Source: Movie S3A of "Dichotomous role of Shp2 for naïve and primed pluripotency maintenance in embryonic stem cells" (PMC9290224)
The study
The authors use mouse embryonic stem cells (ESCs), mainly the OG2 line, to test what the tyrosine phosphatase Shp2 (gene Ptpn11) does in two pluripotent states, naïve and primed. They compare wild-type (WT) cells with stable Shp2 knockdown (KD) cells. Naïve culture medium contains LIF plus two inhibitors, of Mek1 and Gsk3β (LIF+2i); primed medium contains bFGF and Activin.

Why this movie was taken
It is one of four companion recordings, WT or KD cells in LIF+2i or in bFGF/Activin. This one shows WT cells in LIF+2i, as labelled in the frames. It is a single grey-scale transmitted-light view with no fluorescent marker. Images were taken every hour on an automated live-imaging stage. Scale bar 500 µm. The printed clock starts at 0 h and the last frame reads 67 h, but the printed frame totals differ between the first and last frames (23 and 77), so two recordings may be joined and the clock may restart; total elapsed time is unsure.

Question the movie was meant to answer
How do WT ESCs grow in LIF+2i over several days, in the amount of cell-covered area and the form of the cell groups?

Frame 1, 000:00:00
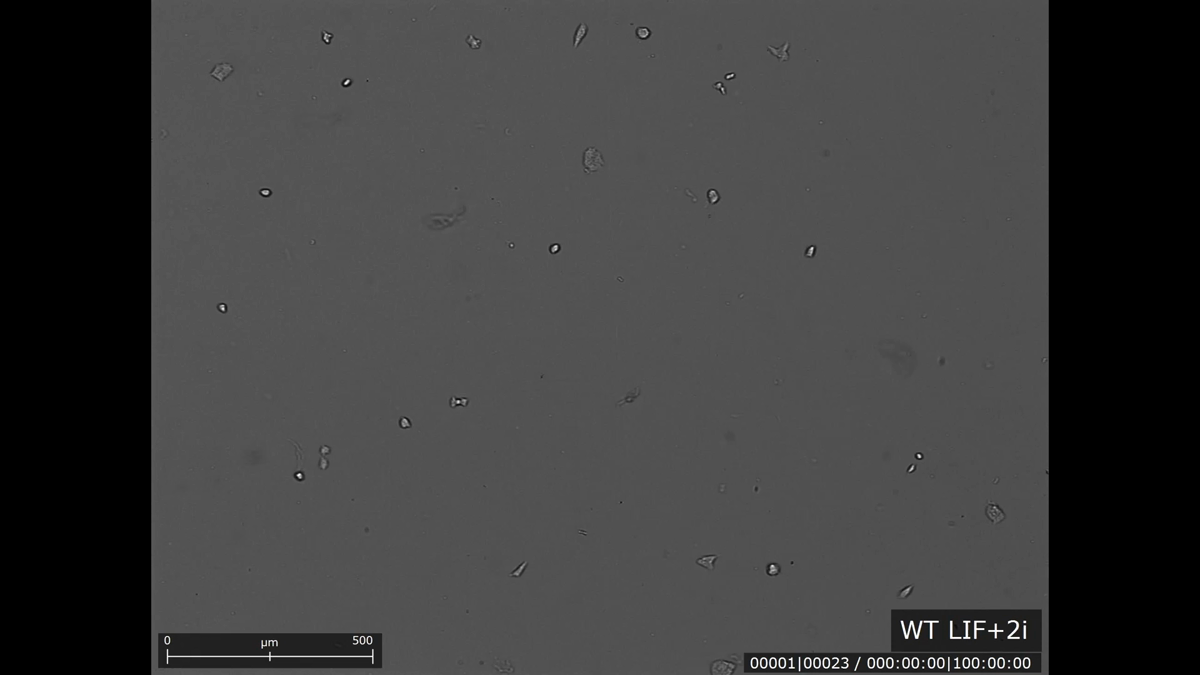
Mouse embryonic stem cells are being filmed here just as they begin to populate a dish. In naïve culture, LIF acts through its receptor and JAK to activate STAT3, which supports the pluripotency network. The Mek1 inhibitor blocks Erk signalling that would push cells toward differentiation, while Gsk3β inhibition stabilises β-catenin and relieves Tcf3 repression of pluripotency genes. Shp2 normally links receptors to Ras–Erk and can dampen STAT3, so Mek inhibition should bypass part of its role. These wild-type cells, with Shp2 intact, give the baseline against which knockdown growth can be judged. In other work, naïve cells divide roughly every half day and stay bound by E-cadherin in compact, domed colonies.

At clock zero the population is at clonal-like density: a few dozen cells, mostly single, cover very little of the surface, and no colony exists yet. Some cells are compact and refractile, so still rounded or weakly attached, while others have flattened into spindle or angular shapes, showing adhesion under way. A few touching pairs could be recent sisters or cells seeded together. The broad, granular, flat cells are possibly residual feeders or differentiated cells; without a marker, neither identity nor pluripotency can be read.

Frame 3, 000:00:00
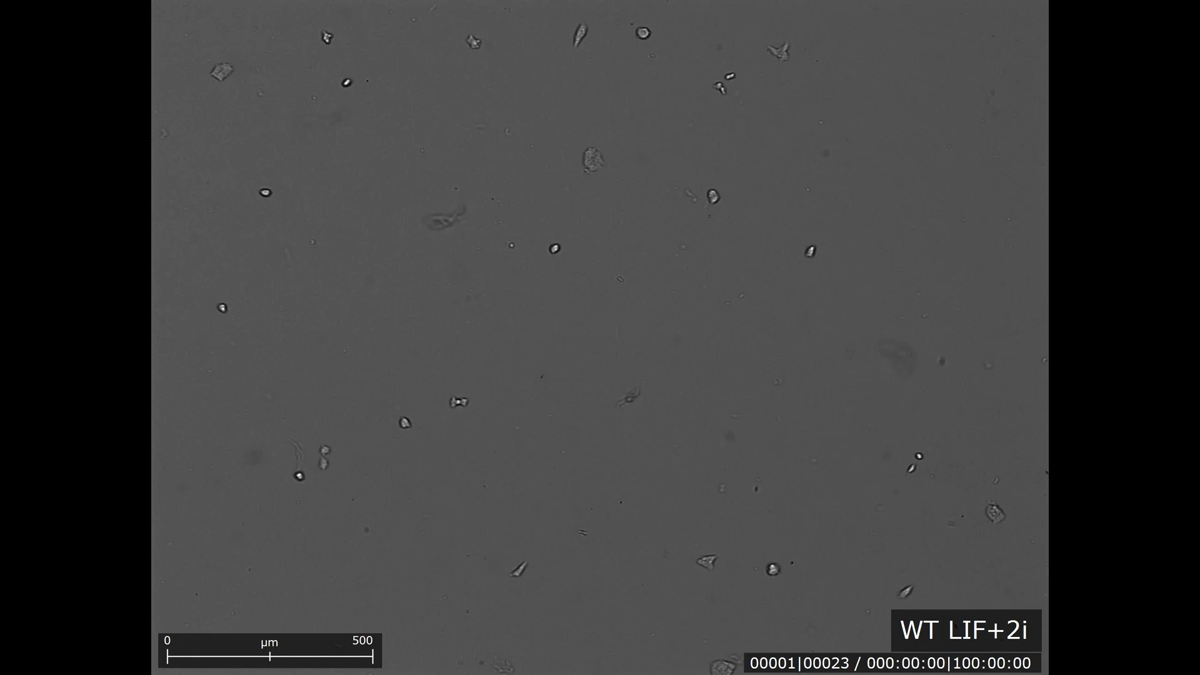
The cells have not moved, divided or changed shape, because the clock still reads 0 h and every cell keeps the same outline. This is the same hourly image held on screen, so the stillness says nothing about motility, attachment or growth, and it should not be read as a lag phase.

The sparse population of mostly single cells therefore remains the baseline for covered area. The dumbbell-shaped pair near the middle of the dish is worth following: two lobes joined at a narrow bright waist could be sisters finishing cytokinesis, though two cells that landed together would look much the same. Later images should help separate the options, since naïve sisters usually stay attached through E-cadherin and found a colony, whereas chance neighbours may drift apart.

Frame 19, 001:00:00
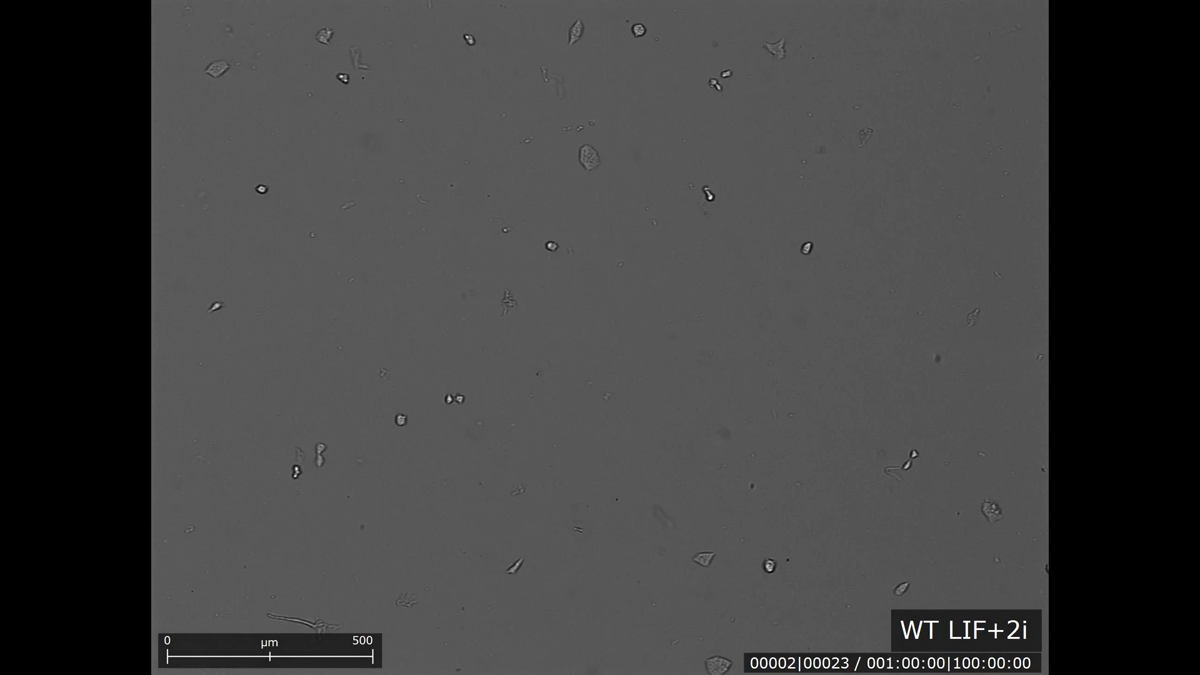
The attached cells are remodelling their cytoskeleton and adhesions within an hour, while covered area barely changes. One compact cell has drawn out into a teardrop with a tapered tail, a star-shaped cell has pulled in its protrusions and rounded up, and another star has spread into a broader polygon. Cells probably probe the surface this way, with actin-driven protrusion and myosin contraction working in opposition. Once a small shared shift of the field is discounted, most hardly travel.

The dumbbell pair has lost its bright waist and become two rounded cells side by side, which fits sisters completing division but does not prove it. Two formerly compact cells are now two-lobed; they may be dividing, though blebbing or a shape change could look similar. The next hours should tell.

Several faint, flat shapes have vanished and others appeared elsewhere, so some that I called possible feeders were probably loose material, not attached cells.

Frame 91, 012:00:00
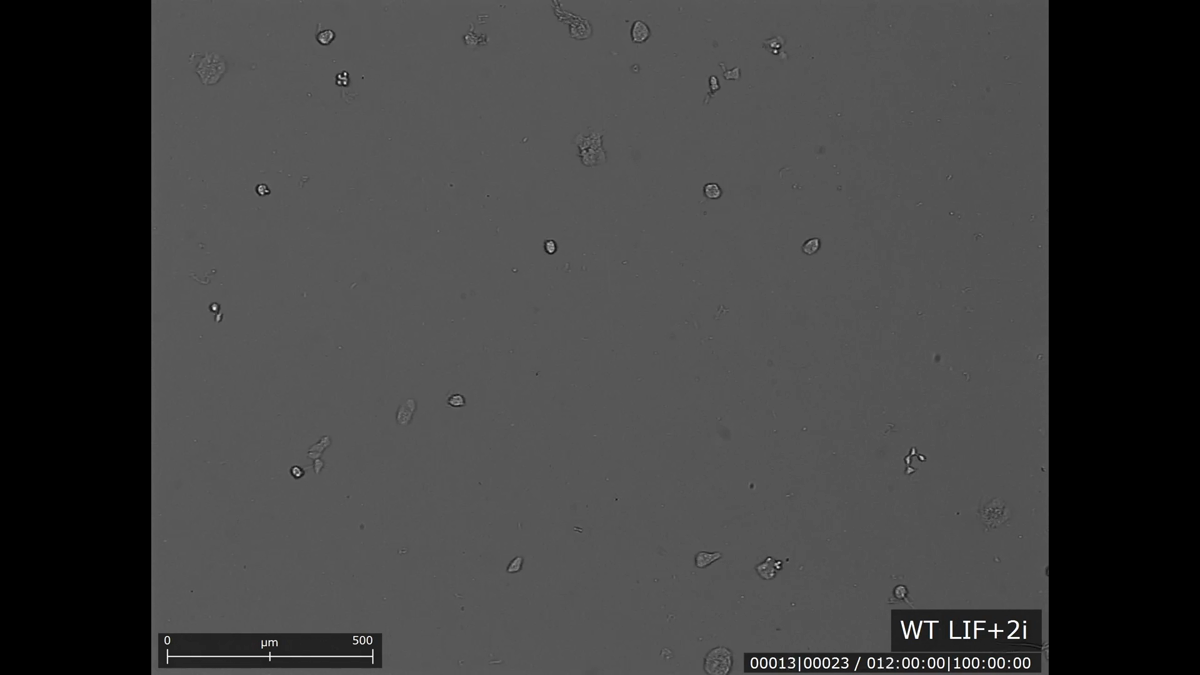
The cells are now cycling and founding small clonal groups, though most of the dish is still bare. The clearest case is the loose pair toward the right: its lower member becomes two by about 6 h, the upper one follows by 8 h, and four cells remain close but not compacted. Nearly synchronous division is typical of sisters. The small lobed body at upper left rounds smoothly for hours, then shows four bright lobes at 12 h, fitting another round of mitosis on a roughly half-day cycle.

Elsewhere adhesion dominates. The former dumbbell pair merges into one compact outline by 4 h and stays so, which supports cohesion, probably through E-cadherin, but still not sisterhood. Small refractile lobes appear briefly on several bodies, probably mitotic rounding, though blebbing is possible. Some bodies enlarge, while others flatten until faint. My "mostly single" was probably too confident, since many larger bodies may already be small cell groups.

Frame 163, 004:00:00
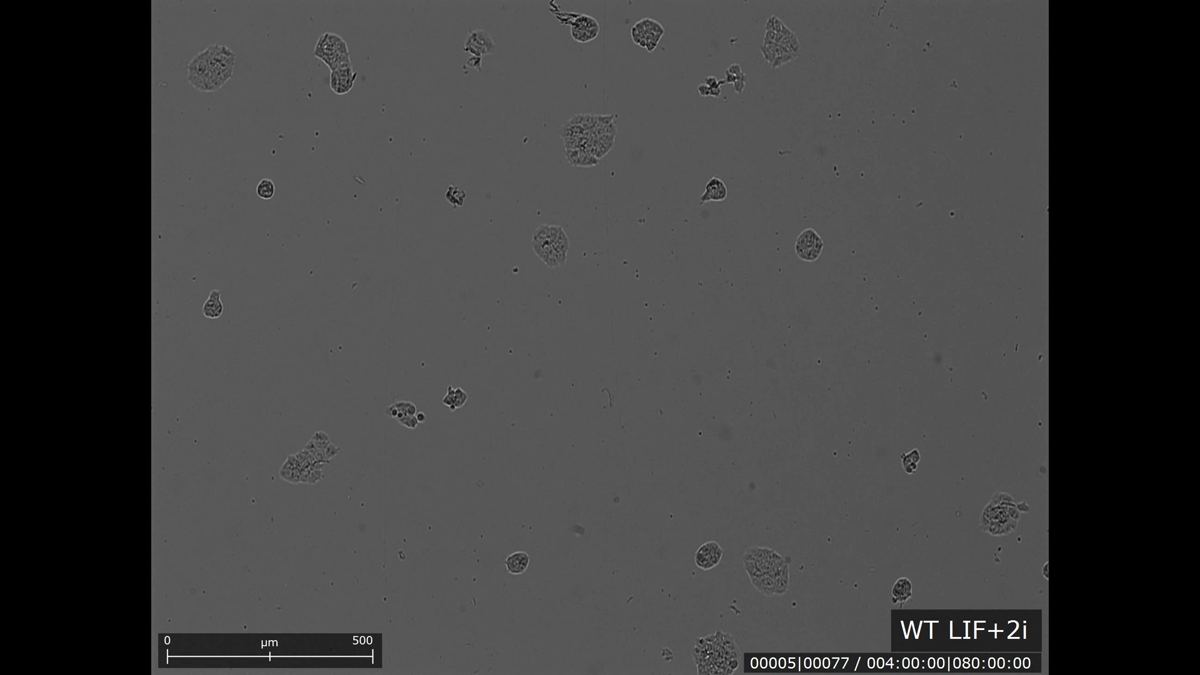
The founders are growing into multicellular colonies, partly by division and partly by fusion, while most of the dish stays bare. The clock runs on to 17 h and then restarts, but the groups keep their places, so this is the same field after an unknown gap, and no growth rate can be read across it. The sharper, darker cell texture also begins there and is probably optical.

The four bright lobes at upper left had smoothed into one compact body by 14 h, fitting division followed by adhesion. That colony touches its neighbour at the new 3 h, and by 4 h the two share one outline, probably held by E-cadherin. The former dumbbell body likewise shows four bright lobes at 14 h and is compact again an hour later. The once-loose quartet has compacted, and the lower-left group has coalesced.

Expansion is uneven. The dumbbell body's colony is only about 65 µm across at the new 4 h, while a compact founder lying below a broad granular body has flattened into a colony about 95 µm across, here called the companion colony. Several broad, granular bodies I suspected were feeders now look like flat, many-celled colonies, one of them the largest in the field. One ragged clump moves over 100 µm in two hours, so it is probably drifting rather than crawling.

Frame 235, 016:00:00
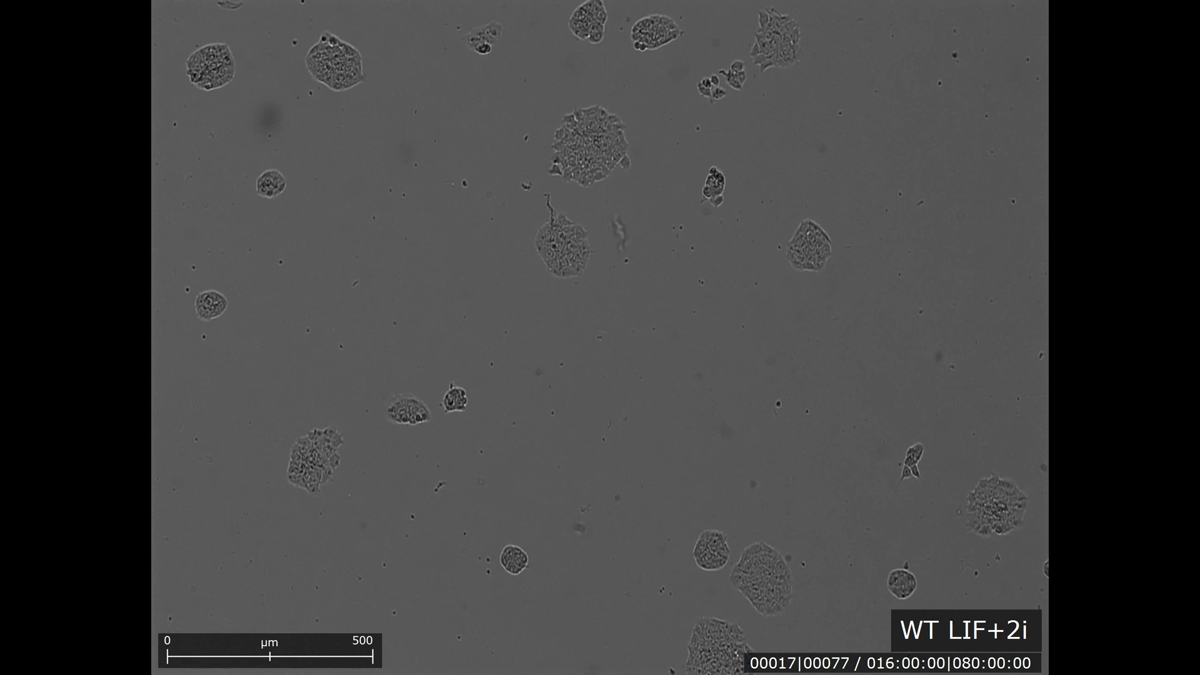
The established colonies are now expanding by proliferation. Over 12 h the largest colony and the companion colony below it each roughly double in projected area, to about 200 and 150 µm across. This fits the half-day cycle known for naïve ESCs, but area also rises when cells spread, so it is not a cell count. Rounded lobes stud the companion colony's rim around 8–10 h and are gone by 16 h, probably mitotic rounding at the edge, though blebbing is possible.

The fused upper-left colony loses its waist by about 8 h and becomes one convex body, as expected if E-cadherin adhesion and cortical tension minimise its free edge. Other colonies stay flatter and angular, so compaction varies even under LIF+2i.

Growth is uneven: two small rounded groups at left roughly double, the small dense colony founded by the dumbbell gains less, and the loose grape-like cluster near the top barely expands, perhaps through slow cycling or cell loss. The ragged clump shifts again and is gone by 8 h, which supports drifting. A thread touching the companion colony is probably debris, not a process.

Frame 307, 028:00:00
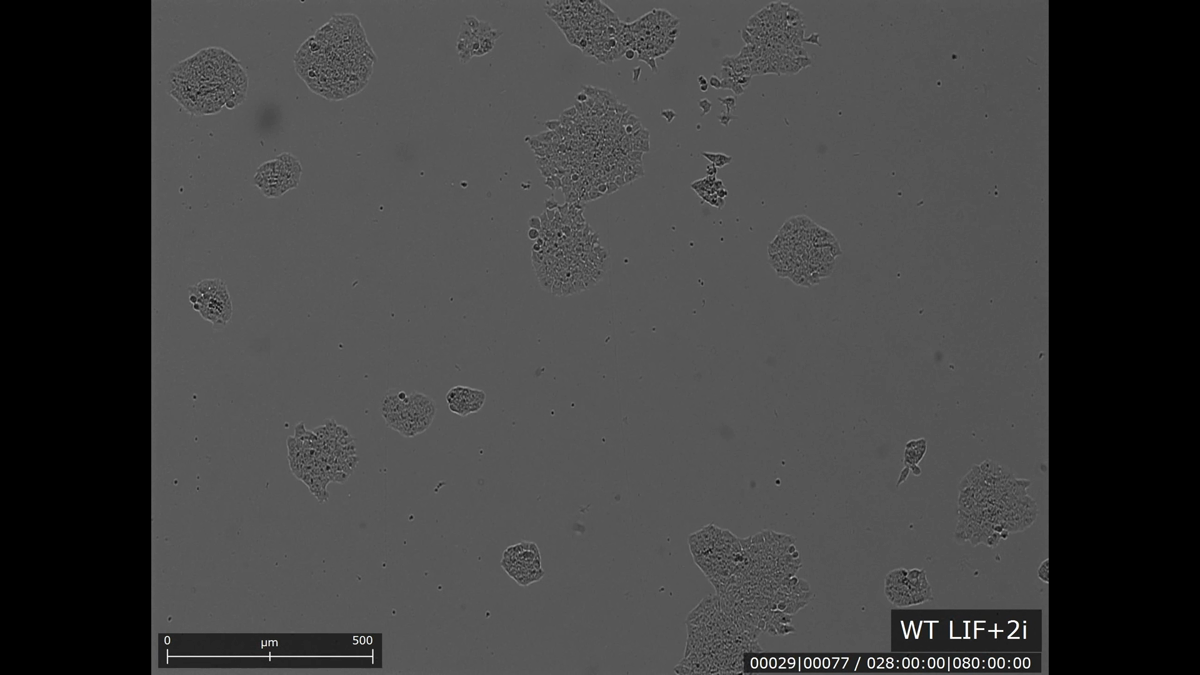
The colonies are now merging as well as proliferating. Isolated colonies, whose area cannot come from fusion, still roughly double over these 12 h (the lone colony at right goes from about 115 to 175 µm across), which sustains the earlier pace. Many lose their bright, smooth rims and look flatter, so spreading probably adds to the gain.

Growing edges close the gaps. At the bottom, the small round colony joins its larger neighbour by 20 h, and both fuse with the third by 26 h. Two top colonies meet by 24 h, when a narrow bridge also links the largest and companion colonies. That bridge appears between 23 and 24 h along the line where the attached thread had pointed across the gap, so the thread may have guided the cells, or it may have been part of a cell process after all. E-cadherin contacts probably seal these junctions; the waists persist, so rounding up lags behind contact.

The grape-like cluster instead loosens into angular, separate cells by about 20 h, and some appear to join the ragged colony beside it. Weak cohesion may therefore explain its poor expansion better than slow cycling. Rounded lobes on one small colony at 26 h mostly resolve by 28 h, as mitotic rounding would, though blebbing remains possible.

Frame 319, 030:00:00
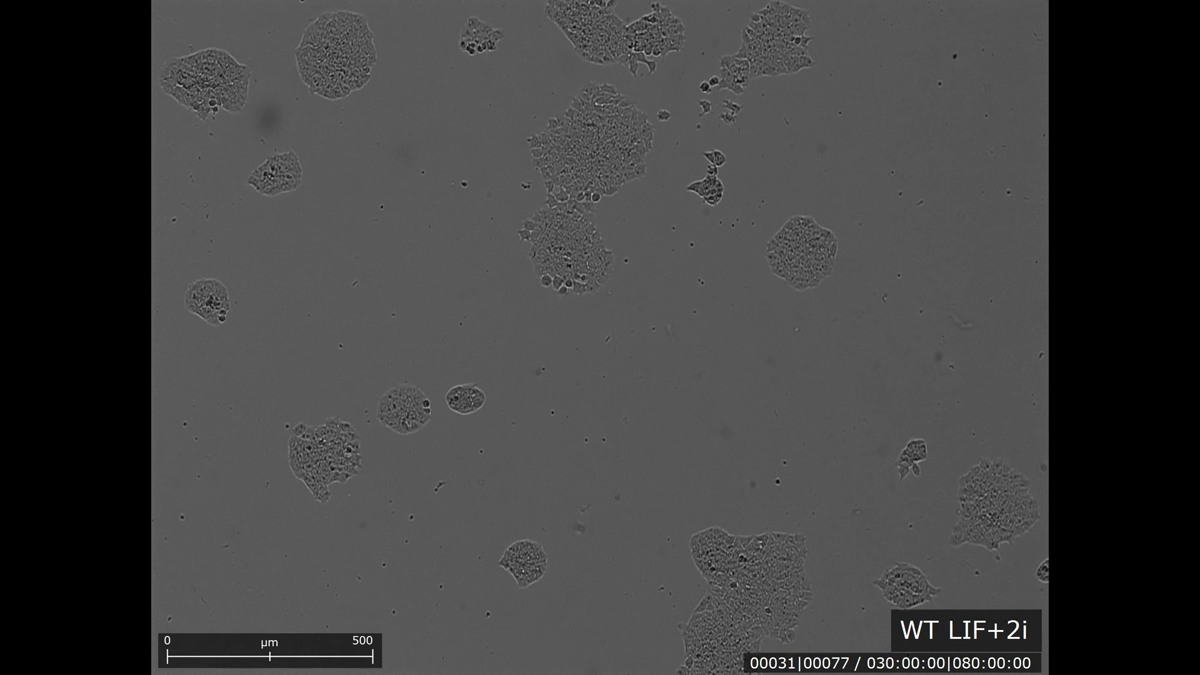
Different cells are probably taking turns in mitosis while colony edges keep remodelling; two hours is too short to measure growth. The small colony at far left carries rounded lobes on its left rim at 28 h, none at 29 h, and a new pair on its lower right at 30 h. The round colony above the lower-left group shows a similar change. The companion colony below the largest one loses its upper-left lobes before new ones appear along its lower edge. Appearance within about an hour, often as pairs, fits unsynchronised rounding and division better than persistent blebbing, though small dying cells cannot be excluded.

Edges are also spreading: the colony at far upper left, whose round neighbour is the earlier fused pair, broadens from about 190 to 215 µm and becomes angular, while the small lower-right colony extends pointed corners, probably actin-driven. The isolated right colony barely changes. The bridge between the largest and companion colonies widens, consistent with strengthening junctions. Some loosened cells beside the ragged top colony draw into its edge, while one isolated angular cell rounds up, perhaps for mitosis or through weakened adhesion.

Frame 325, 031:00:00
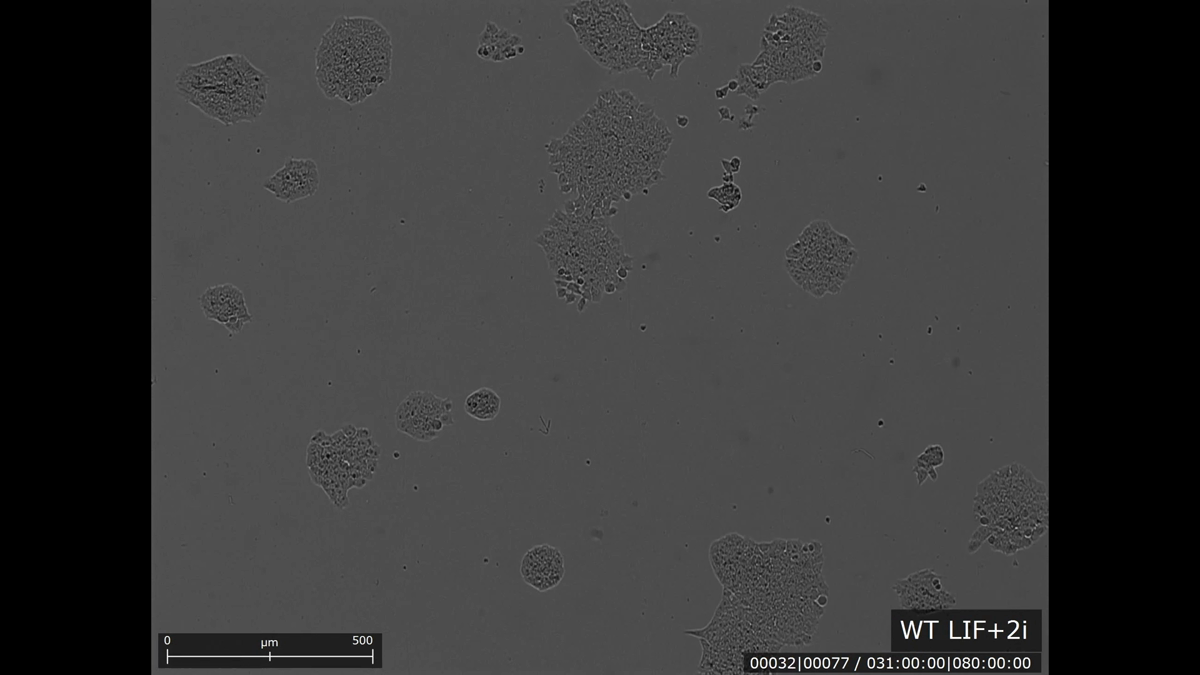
Rounded cells at colony margins are probably leaving mitosis and re-spreading while others round up. The far-left colony shows it best: its rounded lower-right pair is replaced by flatter, angular cells extending beyond the old rim, the outcome expected if daughters readhere after division. This favours mitosis over death, although blebbing is still possible. The upper-left colony likewise loses its lower lobes, while its round neighbour gains several along its lower edge, and the companion colony carries more.

Edges also contract and protrude within this hour. The small round colony left of the merged bottom group withdraws its pointed corner and becomes nearly circular, probably through actomyosin tension, while that group extends a sharp spike from its left margin, probably actin-driven. The isolated right colony gains a scalloped rim but stays about 175 µm across, and the lower-left group loses about 5% of its area. The whole field jumps by about 45 µm and the light dims in this hour, as also happens in the companion knockdown dish, so the plate was probably handled, perhaps for a medium change. The shared displacement is not migration, and some retraction may be a response to that disturbance.

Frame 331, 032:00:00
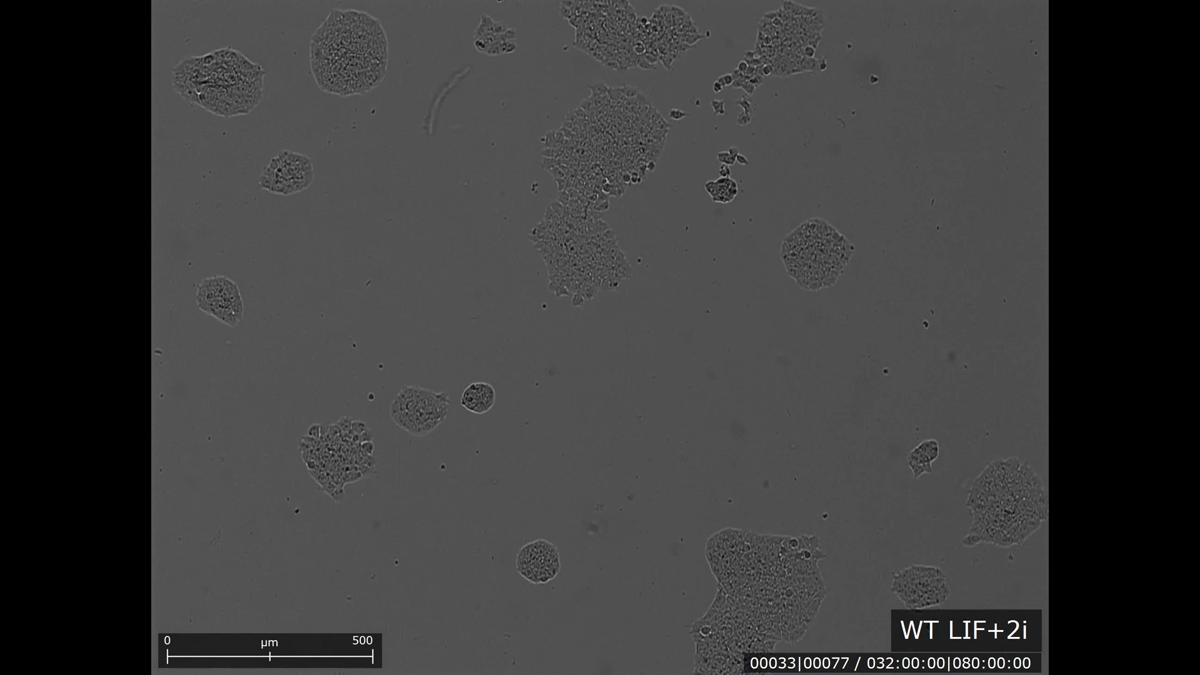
The rounded rim cells are turning over on an hourly scale, as expected of mitosis within a spreading epithelium-like sheet. The companion colony loses nearly all the lobes along its lower edge, and the upper-left colony's round neighbour becomes smooth there too, while the largest colony gains a row on its lower-right rim. Reabsorption without visible loss of those margins favours daughters re-spreading over death, though single cells cannot be traced.

Colony edges are also tightening. The far-left colony takes its angular lower cells into a smooth outline, the colony above it mostly withdraws its pointed corner, and the isolated right colony loses its scallops, probably through E-cadherin contacts and cortical actomyosin tension. The merged bottom group has pulled in its spike, where a rounded cell now sits, so the protrusion was transient. The lower-left group instead looks looser, with more rounded cells.

Near the largest colony, a rounded single cell re-spreads into a tapered shape, arguing against death. The upper-left, far-left and isolated right colonies gain no measurable area, so expansion may have paused briefly after the disturbance of the previous hour, though one hour is a weak test.

